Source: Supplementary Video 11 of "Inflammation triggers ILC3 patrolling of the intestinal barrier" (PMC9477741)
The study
The authors use intravital two-photon imaging of the exposed terminal ileum in living, anaesthetised mice to follow group 3 innate lymphoid cells (ILC3s) in the gut wall, and test what signals influence how these cells behave.

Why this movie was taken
It is the control for an antibody-blocking experiment. The mouse is Rag2−/− RorcGFP Il22TdT, so it lacks T and B cells. Ileum villi are filmed before and after intravenous injection of a non-specific isotype control antibody (rat IgG2b) together with Hoechst. RorcGFP (green) marks ILC3s; Il22TdT (red) reports Il22 expression, so cells with both signals are Il22-expressing ILC3s; Hoechst (blue) labels nuclei and serves to check the injection. One imaging field is shown at a time, with text cards. Images are 2D projections of a 40–60 µm thick volume, typically scanned every 60 s. The printed clock appears to be min:s and reads 120:25 at the end. Scale bar 50 µm.

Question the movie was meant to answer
How do ILC3s in the villi behave before and after injection of the control antibody, and does anything change over time?

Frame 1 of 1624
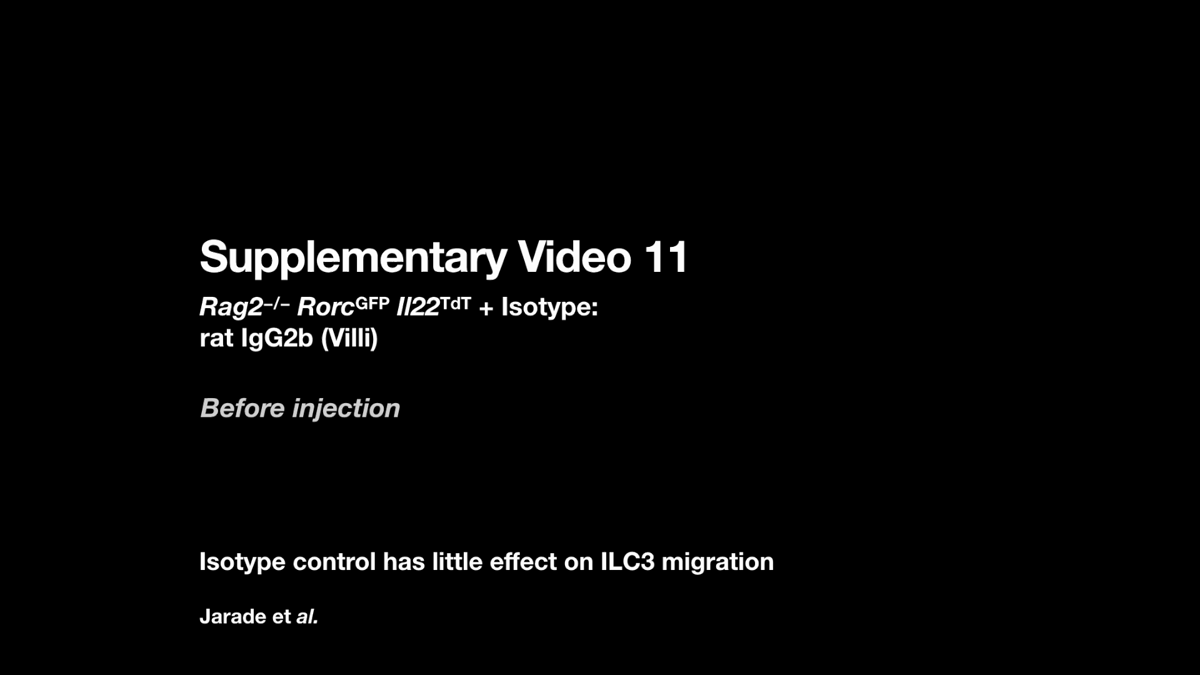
The villus is a finger of absorptive epithelium wrapped around a lamina propria core of capillaries, a lacteal, stroma and immune cells, among them ILC3s. ILC3s depend on the transcription factor RORγt, encoded by Rorc, so RorcGFP marks them here. Other work shows that, without antigen receptors, they respond to cytokines such as IL-23 and IL-1β from myeloid cells by making IL-22, which drives epithelial antimicrobial defence and repair; the Il22TdT reporter shows which cells have expressed that gene. Because Rag2 loss removes T and B cells, RORγt-positive T cells cannot be mistaken for ILC3s. It also changes the tissue: in such mice ILC3s are often more activated and produce more IL-22, probably because adaptive cells no longer restrain the microbiota or compete for cytokines, so baseline behaviour may not match that of an intact gut.

The experiment asks whether injection, a rat IgG2b with no intended target, or prolonged imaging under anaesthesia alters ILC3 movement by itself. Any such change would have to be discounted when judging the blocking antibody.

No tissue is visible yet. The card places the coming sequence before injection, and its statement of little effect on migration is the authors' conclusion, still to be checked against the cells.

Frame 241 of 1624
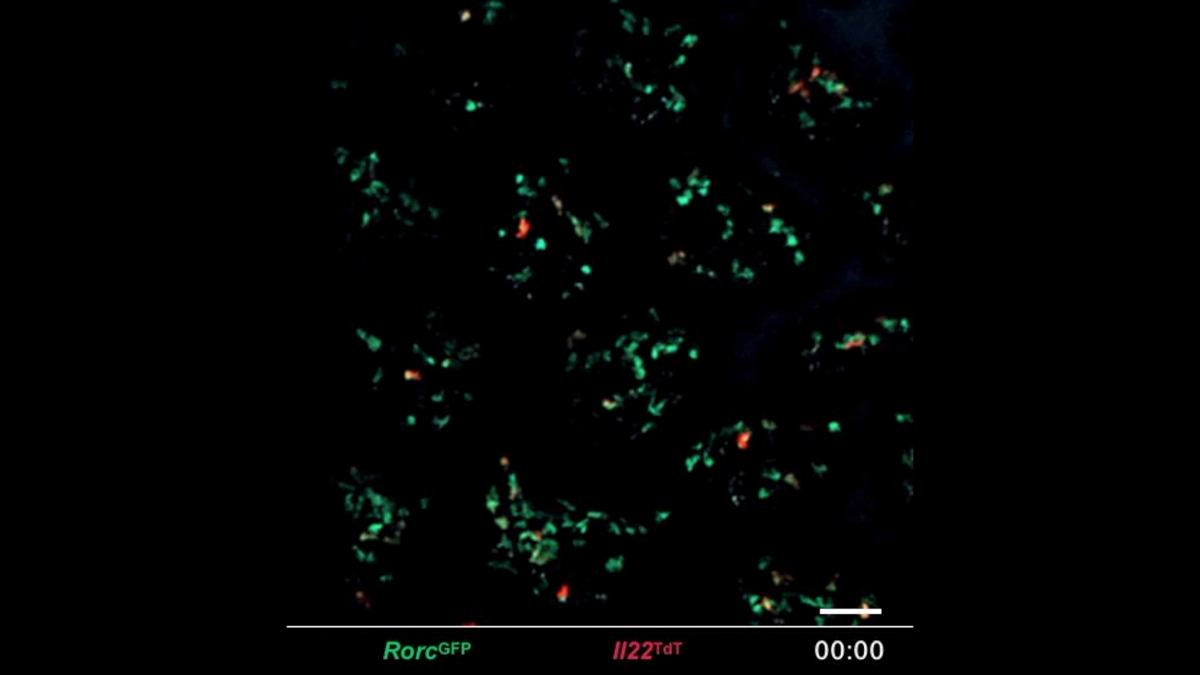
Before injection, the ILC3s sit in the lamina propria cores of more than a dozen villi. RorcGFP-positive cells form separate islands roughly 70–120 µm across, and the dark bands between them are probably unlabelled epithelium plus lumen. In several villi the cells lie around the margin of the core rather than filling it, which would put them close to the epithelium, the main target of IL-22, although a projected volume cannot prove contact.

Only a minority of cells carry strong Il22TdT, usually one or a few per villus beside many RorcGFP-only neighbours. Even without T and B cells, then, Il22 expression is uneven, perhaps because cytokine from myeloid cells is local or intermittent. Tomato can outlast transcription, so it may mark recent expression. Some pale, dim objects in both channels could be autofluorescent phagocytes.

Many cells are elongated or irregular and others compact. That fits a mix of crawling and resting cells, but this is the first time point, so migration cannot yet be judged.

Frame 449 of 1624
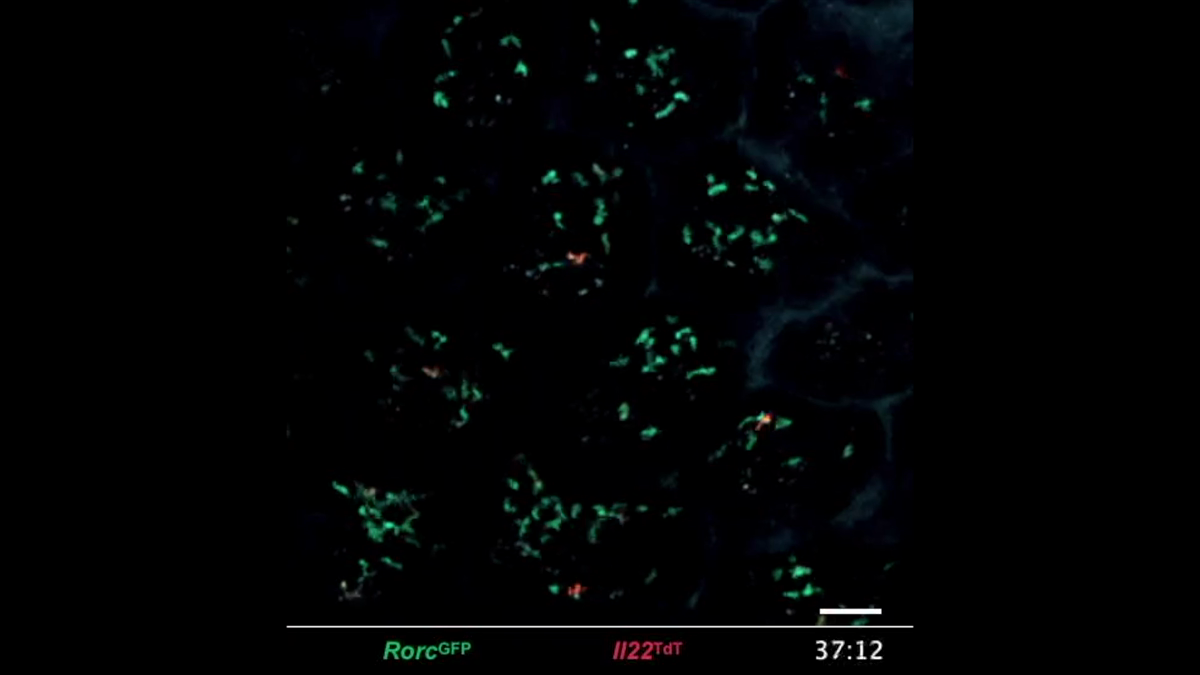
The ILC3s are reshuffling within their villi before any antibody is given, while each villus keeps its own population. In the central villi, RorcGFP cells change shape and neighbours between views about 6 min apart. One group looks tightly packed near 12 min and has opened into separate, elongated cells by 37 min. From about 19 min the typical cell ends some 7 µm from where it was 6 min earlier, against about 2 µm for the pale bodies around it. That fits amoeboid crawling through the stroma, perhaps along capillaries, with villus motion only a small part.

No ILC3 is clearly seen crossing between villi, as expected if epithelium and its basement membrane confine them. From about 20 min pale material brightens in the gaps between the right-hand villi, so it probably lies in the lumen, as mucus or shed cells, with the dark rim inside it being unlabelled epithelium. It gathers without any injection, so exposure of the gut may be enough.

Some Il22TdT cells remain near the same villus margins, suggesting slower or locally retained cells. Visible RorcGFP cells fall by more than a third in the first 6 min and recover by about 29 min, while some villi gain as others lose. Focal drift, not cell loss or changed Il22 expression, is the likelier cause.

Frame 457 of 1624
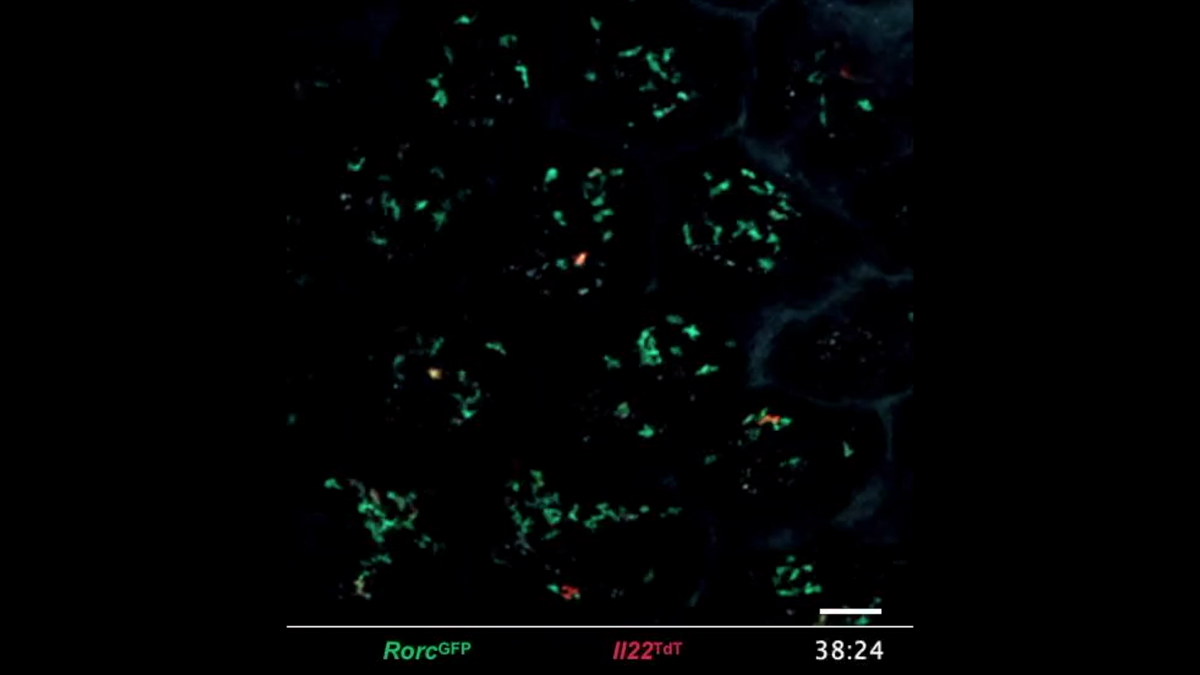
Over a single 72 s step the ILC3s remodel their bodies much more than they travel, as expected of lymphocytes probing the stroma by actin-driven protrusion and retraction. The pale material between the villi and the pale specks in the cores hold nearly still, so here villus motion explains little, which strengthens the case for active crawling. Many RorcGFP cells shift by only a few micrometres, about a cell width or less, or bend and shorten, while others keep their place.

The Il22TdT cells are also motile in shape: in a villus near the middle of the field a spread, branched cell draws into a compact body almost in place, while the one in the villus below and to its right stretches out. So the earlier suggestion of slower or retained cells should not be read as inactivity. They may be scanning locally, perhaps held by adhesion or local cytokine, but one step cannot show it.

In another villus a dim Il22TdT cell becomes compact and brighter. Seventy-two seconds is too short for new reporter to be made and mature, so rounding or a depth shift is likelier.

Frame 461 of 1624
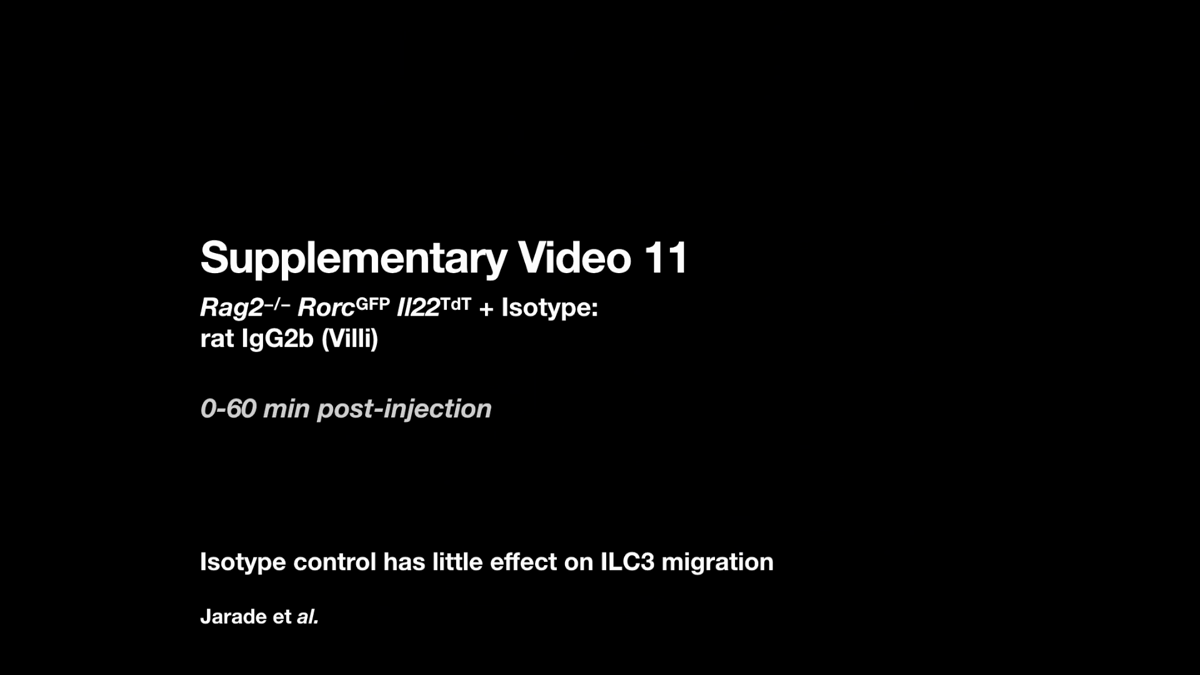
No ILC3s are visible at this point: the card marks the switch from baseline to the first hour after injection, so the last view, near 38 min, is the reference of local shape change and short displacements within each villus.

The injected mix should reach the villi through their capillaries. From other work, these are fenestrated, so Hoechst, a small membrane-permeable dye, should leave quickly and stain nuclei, while IgG, about 150 kDa, should enter the stroma more slowly. Nuclear Hoechst would therefore confirm delivery of the injection, but not antibody around each ILC3.

Rat IgG2b should have no specific target here, but its Fc part could still bind Fc receptors on macrophages. Without B cells this mouse makes no IgG of its own, so those receptors are probably unusually free. A brief indirect effect on ILC3s is thus possible, and the card's repeated "little effect" still needs checking against the cells.

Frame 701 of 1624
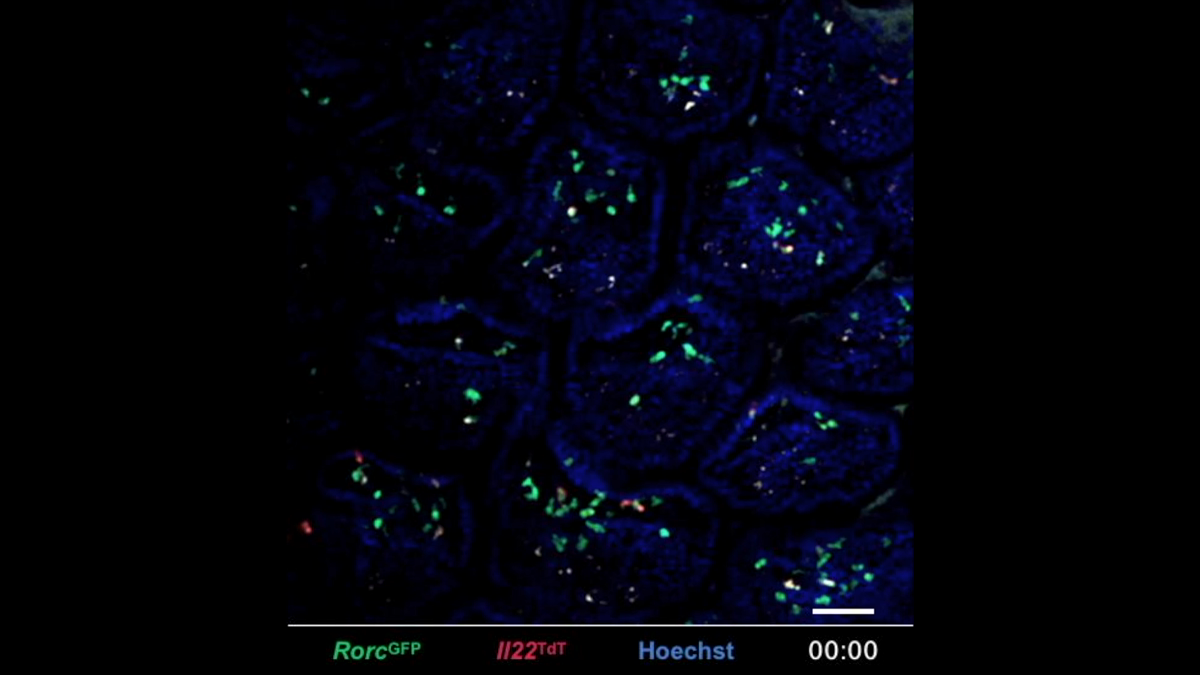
The injected Hoechst has reached the villi and entered the tissue, so delivery worked at least for the dye. Nuclear-scale speckling now fills most villi, and a denser band traces many margins, probably the row of epithelial nuclei, with ILC3s mostly inside it. That fits the earlier idea that the dark gaps are lumen plus apical cytoplasm, but nuclei also overlie the cores in this projection. Dye is already widespread at 00:00, so this clock probably starts with the new recording, some minutes after injection. Fainter Hoechst in the left-hand villi could reflect depth or perfusion.

The ILC3s remain in discrete groups in what appears to be the same field, but about a third fewer are visible than in the last minutes before injection, and they are more compact: the typical length-to-width ratio falls from about 1.7 to 1.5. A slightly shallower sampled depth, nearer the villus tips, would explain both the nuclei over the cores and the missing cells. A brief rounding response to injection cannot be excluded, although similarly compact shapes were seen early in the baseline. Il22TdT stays in a minority. Small specks bright in all channels are probably autofluorescent phagocytes, though Hoechst in a double-reporter ILC3 could look similar. At lower left, two Il22TdT cells show little RorcGFP, perhaps low-Rorc ILC3s or another innate Il22-expressing cell.

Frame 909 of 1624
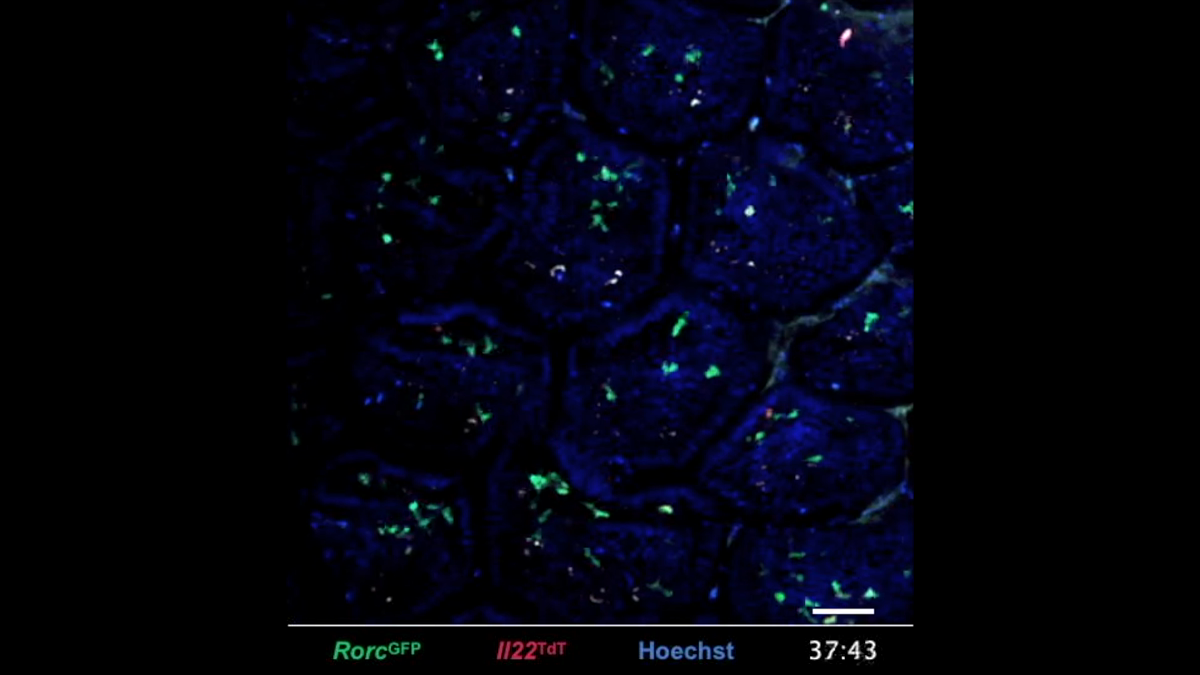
The ILC3s keep crawling after injection, still within their own villi, with no general arrest or mass movement. Tracked cells average about 2 µm/min, while pale bodies appear to move at about 0.6 µm/min. In the central villus, a cluster beneath the epithelium loosens within about 18 min. An isolated RorcGFP cell below it, apparently the same one throughout, moves roughly 30 µm away from the cluster in that time, then about as far back toward the epithelium by 37 min, bending as it goes. This fits local patrolling rather than sustained travel along a gradient. Pale cells in the villus above stay put; one encircles a Hoechst nucleus, supporting a resident phagocyte. A RorcGFP cell lies against it near 15–17 min and has left by 22 min, perhaps a short sampling contact, though the projection cannot prove touch.

Some villi on the right show fewer RorcGFP cells. Since nuclei now fill formerly dark cores, the sampled depth has probably shifted toward epithelium, so loss or exit of ILC3s cannot be inferred. Il22TdT cells remain few, with no sustained rise. Material keeps building up between the right-hand villi, in the same gaps that had begun to brighten before injection, so the antibody is unlikely to be its cause; mucus or shed cells from prolonged exposure is likelier. The scattered Hoechst-bright bodies may be dying cells.

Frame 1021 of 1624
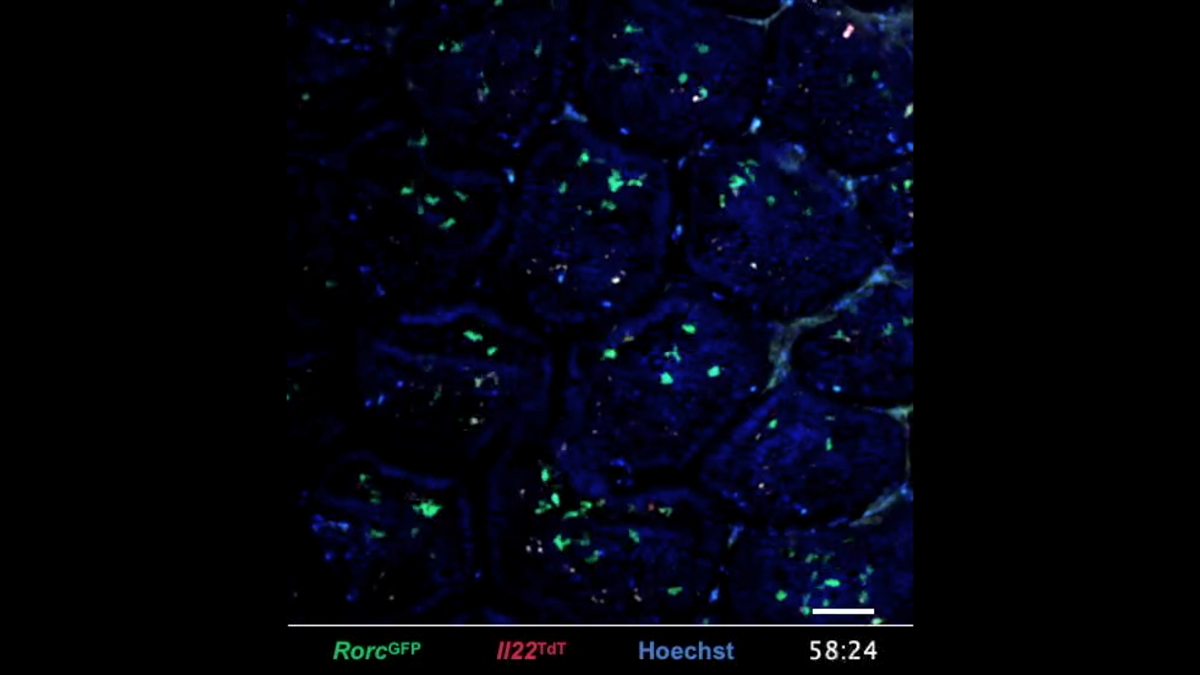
Between about 38 and 58 min after injection, the ILC3s keep crawling, each at its own pace, with no sign of a slow onset of arrest. The clearest traveller appears to be one Il22TdT cell, also RorcGFP-positive later, in the villus left of the central one. It stays near the epithelium until about 44 min, then elongates and covers roughly 50–60 µm by 58 min, about 3–4 µm/min, dimming as it probably changes depth. Il22 expression therefore does not anchor a cell, and the earlier picture of purely local patrolling was too narrow.

In the central villus, one RorcGFP cell moves steadily by about 30 µm, while a second rounds up and holds place and a third barely moves. Below, a tight subepithelial cluster breaks into separate cells, while RorcGFP cells in the neighbouring villus draw together, so clustering is reversible and local, perhaps following short-lived stromal contacts or cytokine. RorcGFP cells are again visible in the right-hand villus, supporting depth shift over loss. Il22TdT cells remain few.

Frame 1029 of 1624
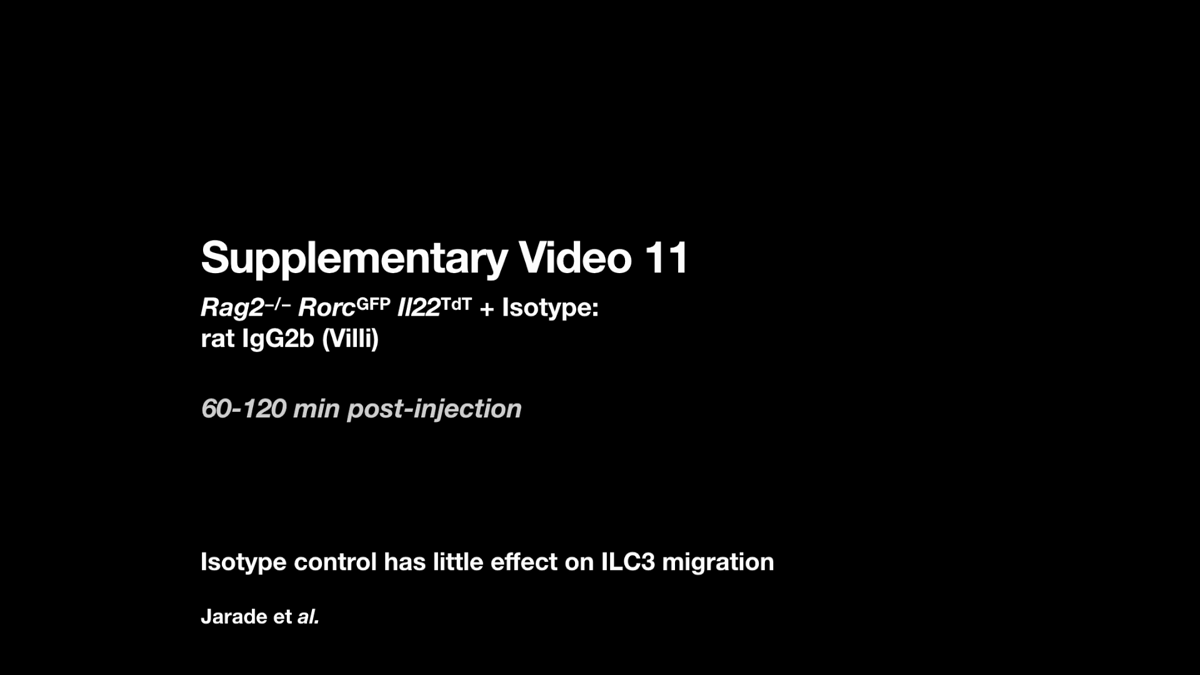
No ILC3s are in view here: the card divides the first hour after injection from the second, so the cells at about 58 min become the new reference. They were still spread through most villi as small groups and single cells, with mixed rounded and irregular shapes and few strong Il22TdT signals.

The second hour tests slower processes than the first. IgG has more time to enter the stroma and engage Fc receptors on macrophages, and any cytokine released in response has time to alter gene expression and motility in ILC3s. A real rise in Il22 could also begin to show, since tomato protein probably needs an hour or more to be made and mature. Cooling, poor perfusion or damage from long exposure would build up too, and would probably slow cells across all villi, whereas depth drift would change which cells are seen.

The card's "little effect" is so far consistent with the first hour, but remains untested for the second.

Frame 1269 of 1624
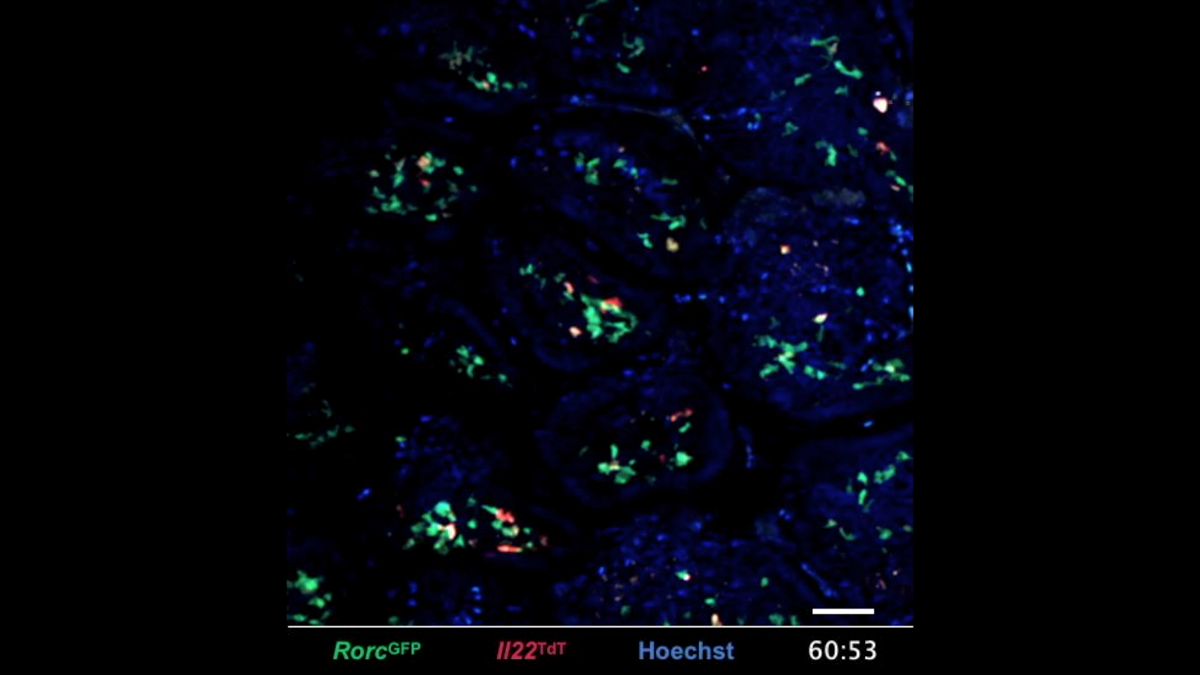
The second hour opens on different villi: their outlines and core shapes do not match the first-hour field, so no cell can be followed across the card and these villi have no baseline of their own. The ILC3s here are again grouped inside the villus cores, with elongated, branched and compact cells side by side. At 60:53 no villus shows general rounding or loss of RorcGFP, so there is no sign of collective arrest or death from antibody, dye or long exposure, though a single view cannot give speed. The central villus of this field holds a tight cluster about 45 µm across, perhaps another passing gathering like those that loosened earlier.

Il22TdT is still in a minority but clearly commoner than in the last view, with several bright cells in the central and lower-left villi. Because the villi differ, this more probably shows patchy Il22 expression along the gut, or less reporter bleaching in freshly scanned tissue, than induction by the injection. At lower left, strongly Il22TdT-positive cells with little RorcGFP lie beside RorcGFP-bright neighbours, perhaps low-Rorc ILC3s.

In the villus below the central one, faint Hoechst outlines a rim roughly 30 µm wide around the ILC3s, about the height of villus epithelium, supporting their confinement to the lamina propria.

